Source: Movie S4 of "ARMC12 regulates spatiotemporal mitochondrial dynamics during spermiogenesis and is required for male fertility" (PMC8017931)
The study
The authors make mice lacking Armc12, a gene expressed mainly in the testis, and examine their sperm and male fertility to learn what the ARMC12 protein does.

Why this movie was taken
A first mutant line carried only an 8-bp deletion, so some altered protein might have remained. A second line was made with an 8,015-bp deletion (LD, large deletion) removing ARMC12 amino acids 11 to 340. This movie shows live sperm from homozygous LD/LD males, as the printed label says; a separate movie shows heterozygous (LD/wt) sperm as control. According to the methods, sperm come from the cauda epididymis, are placed in TYH medium, which can induce capacitation, and Armc12 knockout movies are recorded after 30 min of incubation. Single greyscale panel, sperm bright on a dark background; no fluorescent marker is mentioned for this movie. The exact optics, frame interval and scale are not given, and no clock or scale bar is visible in the supplied frames.

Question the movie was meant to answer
What do the shape and movement of sperm from LD/LD males look like?

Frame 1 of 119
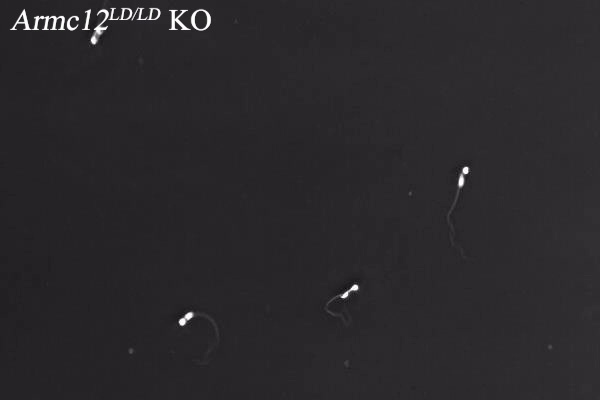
These are mouse sperm, each built from a head carrying the paternal DNA and a single flagellum. The flagellum's axoneme bends as dynein motors slide its microtubule doublets. In normal mouse sperm, a tightly coiled mitochondrial sheath wraps the midpiece just behind the head and supplies ATP. The longer principal piece behind it also makes ATP by glycolysis and carries much of the propulsive wave. In capacitating medium, sperm normally swim vigorously and some become hyperactivated. The experiment asks whether sperm without most of ARMC12 can still build and beat such a tail.

Four sperm are visible, one partly under the label. Each of the three clear cells carries a compact, strongly scattering body close behind the terminal bright spot, probably the head. A second bright spot is not itself abnormal: heterozygous LD/wt sperm have a small one at the far end of a slender midpiece, probably the cytoplasmic droplet, which normally moves from the head toward the annulus [PMC9941515]. In these LD/LD cells the body is about twice as large and sits only about half as far from the head. In one cell it bulges to one side of a short stalk. It could be a large or poorly migrated droplet, bunched mitochondria or a shortened midpiece; unlabelled contrast cannot distinguish these. The flagella are long, but take different shapes: a smooth arc, a gently kinked tail and a sharply folded one. A single frame cannot show whether these are beat phases or fixed deformities.

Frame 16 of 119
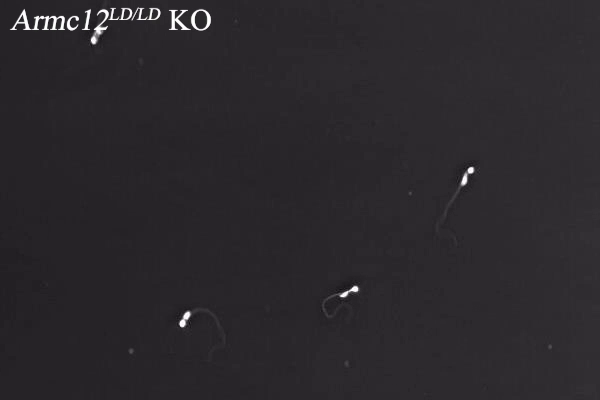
The axonemes are working: dynein is still bending these flagella, but the bending starts behind the bright body. In the sharply folded sperm, the outer tail shifts between tight and open loops, while the turn nearer the head persists, only rounding out. The kinked sperm's distal bend shifts and reshapes repeatedly as its head swings by about 10 degrees and advances by about a head's width. The arc-shaped sperm stays curved to the same side while its tip changes shape, and the whole cell, head and tail together, turns by nearly 20 degrees. Nearby specks stay put, so flow is an unlikely cause.

This partly settles the earlier question: distal shapes are beat phases, whereas the lasting proximal curvature suggests a biased region. In all three cells the stretch from head to bright body keeps its own shape while the tail beats, so the bodies are not passing beat postures and that stretch is probably stiff. In heterozygous sperm the same stretch, the midpiece, curls and straightens over a similar number of frames. Stiffness could come from abnormal midpiece structure or from poor regulation or energy supply there, and heads adhering to the glass could also limit progress. The visible part of the sperm under the label does not move.

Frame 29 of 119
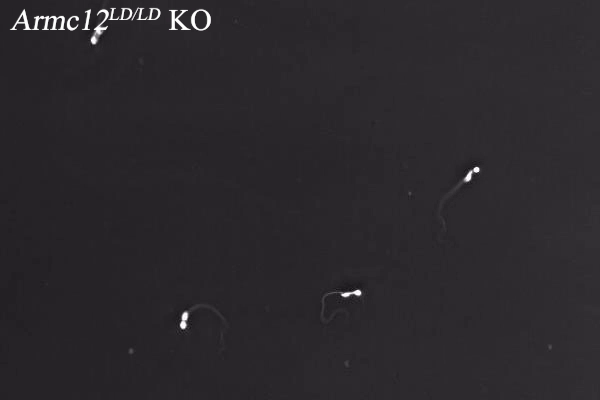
The axonemes keep generating bends that run toward the tail tip, so dynein activity and wave propagation survive without most of ARMC12; what is missing is bending just behind the head. In the sharply folded sperm, the loop deepens and narrows, gives way to an S-shaped tail, then re-forms much as before, about one beat cycle. Its head, stalk and bright body tilt together by roughly 20 degrees like a rigid unit, but travel less than a head width. In heterozygous sperm this same stretch can bend nearly back on itself, so its rigidity here is a real difference from the control.

The kinked sperm does progress: its head moves by about its own width while bends reshape the outer half of the tail and the stretch behind the bright body stays nearly straight. Firm adhesion therefore cannot explain this cell's behaviour. The arc-shaped sperm mostly pivots, turning by almost another 20 degrees while still curved to one side, as an asymmetric beat would produce. A stiff or poorly powered midpiece could confine effective bending distally, as in other mutants with a disorganized mitochondrial sheath and a stiff midpiece [PMC12218091], but the movie cannot separate these causes. The partly hidden sperm remains still.

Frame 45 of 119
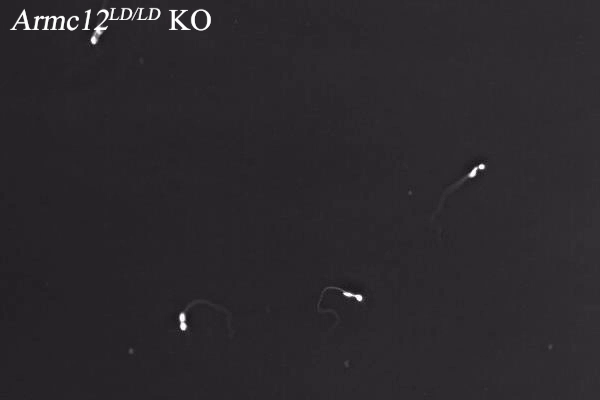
The axoneme of the folded sperm completes most of another beat, with bends passing toward the tip over a proximal curve that never reverses. Its distal hook slides outward until the tail is almost straight beyond the turn. An opposite bend then appears, and by the end a new outer fold is forming. As the near-head turn rounds up late in the interval, the head, stalk and bright body swing together by about 25 to 30 degrees. This swing goes the same way as the earlier tilts and is not undone, so the beat is turning the cell rather than merely rocking it, although each step probably includes some counter-rotation against the bending tail.

This supports a lasting bend or one-sided bias just beyond the bright body with a propagating wave superimposed on it, though dynein asymmetry and misassembled structure would look alike here. The kinked sperm, straighter behind its bright body, again advances about one head width. The arc-shaped sperm opens its curve and shifts its tail tip without reversing; its head stays nearly in place, but the whole cell turns by almost 20 degrees more. The partly hidden sperm is still motionless.

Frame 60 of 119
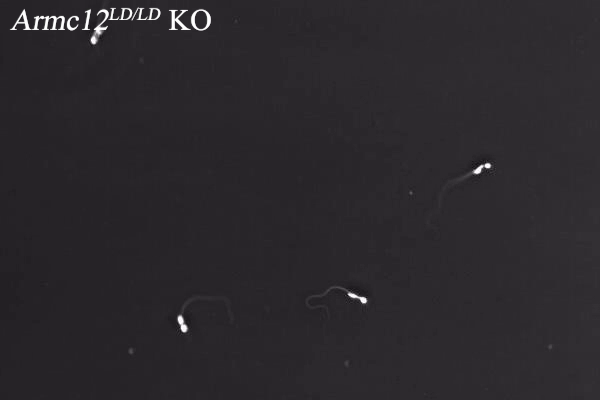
The axoneme of the folded sperm keeps sending bends toward the tip, and now the curve nearest its head gives way more than before. The outer hook tightens into a small fold, then opens into an S-shaped tail. By the end the near-head turn has flattened to a shallow arch, with an opposite bend beyond it and a new outer loop. The arch still curves to its usual side, but its opening argues against a rigid kink; a one-sided bias in dynein-driven bending or in elasticity now seems more likely. As the tail reshapes, the head and bright body tilt together by about 15 degrees, then swing back by about 10, with a net advance of about a head width.

The kinked sperm gains about one head width, its bends still concentrated beyond a nearly straight stretch behind the bright body. The arc-shaped sperm, still curved one way, turns by about another 15 degrees and bends its outer tail more sharply, with little travel. The partly hidden sperm stays still. Wave generation persists in all three moving cells; in the arc-shaped one it yields turning more than progress.

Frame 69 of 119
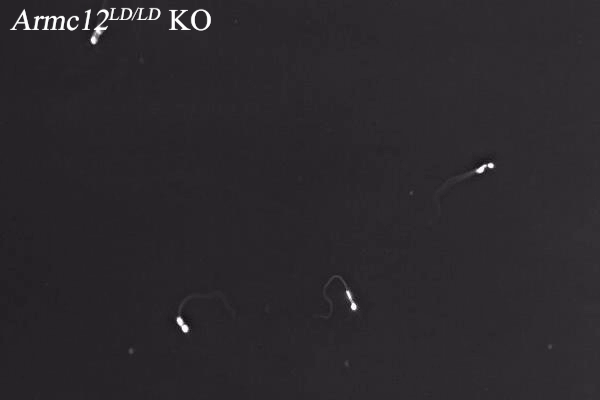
The axoneme of the folded sperm now rebuilds its strong near-head bend, turning the shallow arch into a hairpin on the same side as before. Meanwhile the older outer loop runs off toward the tip and the opposite bend follows it. As the hairpin deepens, over most of the interval, the head, stalk and bright body swing together by roughly 45 degrees, the largest rotation so far. Probably they counter-rotate against the bending tail; the head ends up about two head widths away, displaced sideways and partly backward rather than forward.

Opening and then re-forming strengthens the case for active, one-sided dynein bending over a fixed kink. Such a deep bend also suggests that this tail is not severely short of ATP, though reduced supply remains possible. Its head-to-body segment stays straight, with bending beginning just beyond it.

The kinked sperm advances only about half a head width. The arc-shaped sperm relaxes its distal hook and turns a little further without travelling, and the partly hidden cell remains still.

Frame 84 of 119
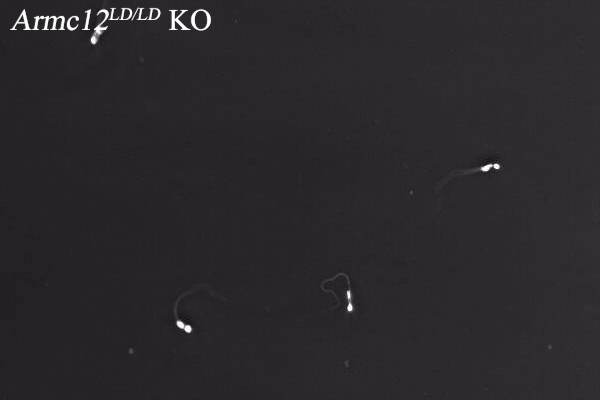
The axonemes keep beating, and one-sided bending continues to turn the cells. In the arc-shaped sperm, the head, bright body and curved tail all rotate the same way by roughly 25 degrees, gradually and with little travel, somewhat faster than in the earlier intervals. A head rocking against its tail would turn the opposite way, so this looks like net steering by an asymmetric beat, perhaps around a loosely held head.

In the folded sperm, the near-head hairpin first narrows, then broadens late, while the outer tail is thrown outward, returns to an S and finally folds back on itself, about one beat. Its head and bright body give a brief reverse tilt of about 5 degrees and then rotate on in the direction of the big swing, ending 15 to 20 degrees further round with almost no progress. The large rotation was therefore not the forward half of a rock; it added to a continuing turn.

The kinked sperm again gains about one head width, with bending still beyond a nearly straight proximal stretch. In every moving cell the segment from head to bright body still fails to bend. The partly hidden cell remains still.

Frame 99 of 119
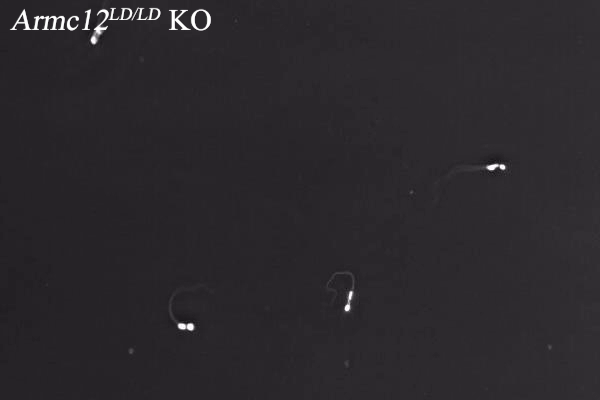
The curved axonemes keep turning bending into rotation more than travel. The arc-shaped sperm turns by another 25 degrees or so, its head, bright body and tail rotating together while the head shifts by less than its own width. The turn follows the direction in which the curved tail would push the cell head-first around its own arc. This strengthens the case for steering by a biased beat, although weak adhesion at the head may hold the pivot.

In the folded sperm, the outer loop swings outward, the opposite bend deepens and runs off toward the tip, and then the near-head arch broadens and an outer fold re-forms, again about one beat. Its head and bright body hold nearly steady at first, apart from a slight reverse tilt, then rotate by about 20 degrees in their established direction, opposite to the arc-shaped cell's, staying nearly in place.

The kinked sperm, straightest behind its bright body, still gains about one head width. The difference between cells suggests that proximal curvature costs progress. The partly hidden cell remains still.

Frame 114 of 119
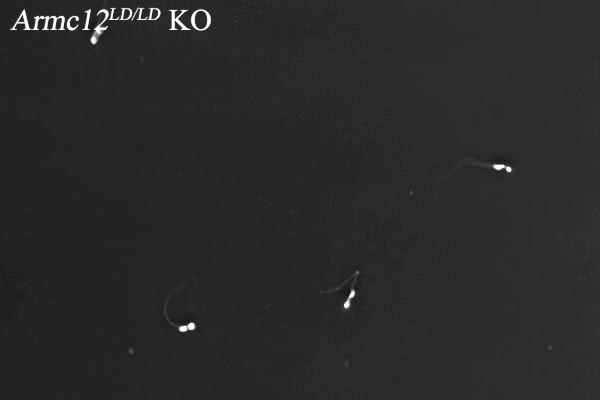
The axoneme of the folded sperm sends another bend outward, and the cell then probably rolls about its length. The outer loop opens, an opposite bend deepens behind it, and the near-head arch narrows while remaining smooth. At the very end, within a step or two, this arch becomes a sharp V with a bright apex. At the same time the slender bright body becomes shorter and rounder, bulging to one side, and a second bright point appears at a bend along the outer arm. A wave seen nearly edge-on would explain all three changes, since the tail scatters most where it runs toward the viewer. A true hinge in the flagellum is possible, but would not by itself reshape the bright body. Some earlier apparent opening and narrowing of the arch may therefore include rotation in depth, which weakens my case for purely active bending. The head hardly travels.

The arc-shaped sperm turns another 20 degrees in its established direction, supporting biased steering. The kinked sperm advances about one head width, its head tipping as a bend rises closer behind the bright body. The partly hidden cell stays still.

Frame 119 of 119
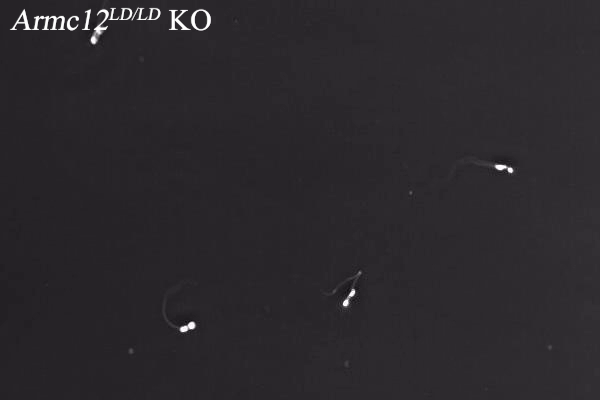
The folded sperm's axoneme still sends bends along the outer tail, while the near-head arch keeps its V shape. A new bend forms partway along the outer arm, carrying bright points where the tail turns in depth, yet the bright apex stays put and the head and bright body tilt only a few degrees. The V lasts well under one beat here, so its persistence cannot show a hinge; the bright body also keeps its new sideways bulge, as expected if the rolled cell simply stays edge-on.

The kinked sperm's outer tail switches between shallow and steep shapes from frame to frame, so its beat may be undersampled, yet its head gains well under half a width. The arc-shaped sperm turns almost 10 degrees further in its usual direction, and the hidden cell stays still.

Overall, these LD/LD sperm build long, beating tails but carry large bright bodies close behind their heads, and the stretch between head and body does not bend. Two cells mostly turn, while the kinked one makes steady progress. Abnormal midpiece structure, with disorganized mitochondria, is a plausible cause, but this movie shows neither mitochondria nor ATP.

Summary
A mouse sperm swims when axonemal dyneins bend its flagellum and the bends travel toward the tip; the midpiece normally bends too and contributes mitochondrial ATP. There is no clock, so times are frame numbers. From frame 1, the three clear LD/LD sperm have long flagella and a large bright body close behind the head. All three beat throughout and bends run outward, but the stretch from head to bright body never visibly bends; the wave begins beyond it. Much of the bending ends up as steady turning. By frame 119 the arc-shaped sperm has turned roughly 160 degrees, head and tail together, while its head ends only one to two head widths away. The folded sperm also turned roughly 160 degrees, in steps and the opposite way, and its head ended about three head widths away. Its near-head bend opened around frame 60, re-formed by frame 69 and looked like a sharp V from frame 113 to the end. The kinked sperm, straightest behind its bright body, progressed most, about eight head widths, while turning about 80 degrees. The partly hidden sperm never visibly moved.

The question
LD/LD sperm have long tails that beat, but their midpiece region looks abnormal and behaves as a rigid unit with the head. In the heterozygous LD/wt movie the midpiece curls and straightens with every beat, and a small bright spot, probably the cytoplasmic droplet, marks its far end. In LD/LD cells the bright body is about twice as large, sits about half as far from the head, and the segment stays straight. The homozygous 8-bp-deletion movie shows the same short, rigid segment, so the two alleles agree. Travel separates the genotypes less cleanly: two LD/LD cells mostly turn and one appears immotile, but the kinked cell's head ends about as far away as those of the two LD/wt sperm. The movie has no scale or known frame interval, and a few cells cannot give population motility. It cannot show whether the bright body contains mitochondria, or whether the rigidity comes from structure, low ATP or altered signalling.

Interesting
First, the rigid segment resembles that of other mutants. Mice lacking CCDC112 have a disorganized mitochondrial sheath and a stiff midpiece [PMC12218091]. SPATA33 mutants have an inflexible midpiece with normal sperm shape, because calcineurin is lost from the mitochondria [PMC8536318]. Mice lacking ODF4 keep a large droplet and have an immotile midpiece with a moving principal piece [PMC9941515]. I am confident of the rigidity here, not of which mechanism applies. Staining mitochondria and calcineurin, and measuring midpiece bending in demembranated sperm given ATP, would separate structure, signalling and energy.

Second, each moving sperm turns the way its curved tail would steer it: the arc-shaped cell one way, the folded and kinked cells the other. Opposite turns and motionless specks argue against flow. The cause is less sure; tracking many free cells in deeper chambers, with head orientation scored, would separate a biased beat from head adhesion.

Third, the folded sperm's arch becomes a V just as its bright body changes shape and bright points appear along the outer arm. A roll that shows the wave edge-on fits best. The apex lies about one and a half control midpiece lengths from the head, so a hinge at the midpiece–principal piece junction looks unlikely unless this midpiece is unusually long. Fast three-dimensional imaging with an annulus marker such as SEPT4 would test it.

